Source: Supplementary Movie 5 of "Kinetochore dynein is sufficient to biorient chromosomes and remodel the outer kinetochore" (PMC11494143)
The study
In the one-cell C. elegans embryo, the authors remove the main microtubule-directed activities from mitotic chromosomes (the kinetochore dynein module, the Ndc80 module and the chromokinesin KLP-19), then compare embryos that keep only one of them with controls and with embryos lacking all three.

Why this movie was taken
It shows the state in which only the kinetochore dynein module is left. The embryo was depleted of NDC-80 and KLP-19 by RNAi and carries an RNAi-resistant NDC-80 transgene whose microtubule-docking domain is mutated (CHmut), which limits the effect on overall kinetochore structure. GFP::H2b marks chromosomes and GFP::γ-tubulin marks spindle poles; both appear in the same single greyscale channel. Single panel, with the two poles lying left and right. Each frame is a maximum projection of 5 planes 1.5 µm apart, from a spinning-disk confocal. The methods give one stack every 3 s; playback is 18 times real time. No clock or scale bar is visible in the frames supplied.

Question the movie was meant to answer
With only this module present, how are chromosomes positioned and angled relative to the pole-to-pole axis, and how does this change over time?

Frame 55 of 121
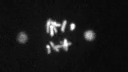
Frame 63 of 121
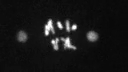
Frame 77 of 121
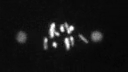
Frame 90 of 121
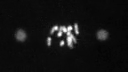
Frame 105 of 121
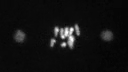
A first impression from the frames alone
A stray chromosome turns gradually toward crosswise before it slides back to its neighbours. Seen: after passing its neighbours, the rod lies at a shallow angle to the spindle axis (frames 66-73). It steepens progressively in the sampled frames, from roughly 30 to 55-60 degrees by frame 86, while its centre barely moves. Only then does it move inward, between frames 86 and 90. My earlier notes recorded the wait and the return but not this rotation. Inference: turning may be the rate-limiting step. The sister face looking away from the near pole could slowly gain microtubules from the far pole, and the inward move would follow once enough have engaged. That would make dynein a slow corrector of one-sided attachment, with angle changing before position. Rotational drag or residual KLP-19 could also contribute. This is one chromosome.

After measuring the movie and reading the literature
Two stray chromosomes, mistaken for one, return differently
The stray chromosome near the right pole is really two chromosomes in succession: both started back while still oblique, and the second first turned about halfway to crosswise in roughly 15 seconds and then waited, much like the sequence the paper plots for one chromosome.

What cannot be tested comes first: this embryo has no dynein, kinetochore or microtubule marker, no depth stack, and no replicate, so the cause of the turn and the capture of either face are inferred. What follows counts two stray chromosomes in one embryo.

A rod near the right pole does turn before it comes back, but the finding as written splices two chromosomes. In consecutive frames the rod outside the group in 64-70 (A) falls back, and in 71-72 it is seen together with a dimmer rod (B) sliding poleward. From 73 the isolated rod is B.

B's turn is real. Its angle rises from 28 deg at frame 73 to about 55 at 81, then holds near 53 to frame 87. Its length stays constant, so it rotates in the image plane. It creeps slightly poleward while turning, waits, then reaches the group in about three frames. Matching to Fig. 2a implies about 2 s per frame, so the turn takes about 16 s, inside the 6-18 s the paper plots for dynein-only chromosomes (Supp. Fig. 5a).

Turning as the rate-limiting step is not supported. B waits 12-16 s at a steady angle, and its angle drops to about 43 deg as it starts back. Rod A's tip retreats through frame 70 with its free part at 34-45 deg, and it is upright only at 73-74. So 2 of 2 strays start back oblique. Against this, A steepens by about 10 deg as its retreat begins, and the single chromosome in movie 6 is fully oriented before it moves inward.

The better account is already published: one face is engaged as the chromosome turns, it waits, and capture of the far face draws it back. Fig. 4b and Supp. Fig. 3h plot that for one chromosome, and movie 6 shows it. Blank-slate rods stay parallel, and removing dynein's adapters prevents turning (Fig. 3a,b). A reviewer raised a bounce-back in this movie; the authors found no consistent evidence for one.

A timing rival remains, since B returns shortly before the frame labelled anaphase; A's earlier return argues against it as a general rule.

What is left is one chromosome that turned only partly, mostly after its poleward run, and still came back. The paper stresses tight coupling and shows some oblique outer chromosomes in a largely bioriented set (Fig. 3c), so this is a small variant to count in replicates, not a new mechanism.

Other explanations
1. Turning is rate limiting and triggers return (about 10%). For: B turns first; A steepens about 10 deg at frame 67; movie 6 turns fully before moving inward (1 of 1). Against: B's plateau without movement, its angle reversal, and A's retreat at 34-45 deg through frame 70.
2. Cell-cycle or spindle-wide timing sets the return (about 15%). For: B returns 14-18 s before the frame matching the panel labelled anaphase (frame 97); dynein leaves lateral chromosomes after anaphase onset (Supp. Fig. 5e). Against: that loss comes after, not before, anaphase onset; A returned about 36 s earlier; spindle elongation is steady across 87-90.
3. Passive rotation, pole repulsion or residual KLP-19 (about 5%). For: RNAi can be incomplete, and residual KLP-19 was not measured. Against: blank-slate rods, with the same klp-19 RNAi, stay parallel (1 embryo; Fig. 2c).
4. z-tilt: excluded for B by constant length; not tested for A.
5. Identity error: correct for 66-90 as stated; frames 73-88 follow one isolated rod.

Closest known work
Nearest: PMC11494143 (source; opened): same state, same turn-wait-return plotted for one chromosome. Left as new: one chromosome whose turn largely follows its poleward run, stops near 53 deg, and still returns.
PMC12540835 (opened, passages): human polar kinetochores, slow then fast congression with progressive reorientation of the sister axis, initiated by end-on conversion. Differs: monocentric, minutes, Ndc80 present.
PMC10329006 (opened, passages): C. elegans oocyte meiosis, 4D angle and position; KLP-19 and dynein promote timely orientation and congression. Differs: acentrosomal meiosis.
PMC4282051 and PMC6303103 (abstracts only): biorientation near the pole then depolymerisation-coupled pulling; BUB-1/RZZ/dynein speeding end-on attachment.

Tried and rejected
Z-tilt for B (length constant). Spindle rocking (axis-corrected). One continuous rod (two visible in 71-72). A line fits in 69-72 and B fits in 88-90 are contaminated by overlap; A was re-measured from its free part and tip, whose pooled angle and tip values in 71-76 mix in B and were not used. Ridge tracing of the faint rod in 96-98 failed, so its shallow angle is by eye. Left lower rod: apart from 3 poorly segmented frames (72-74), angle ranges over about 61-90 deg with little position change, so 20-deg changes occur without a return. Measurements against my reading: B stops at 53 deg and not near 90; A steepens about 10 deg at frame 67; movie 6 orients fully before returning; B's turn and poleward creep are correlated (r=0.80), so turn and translocation are only partly separated.

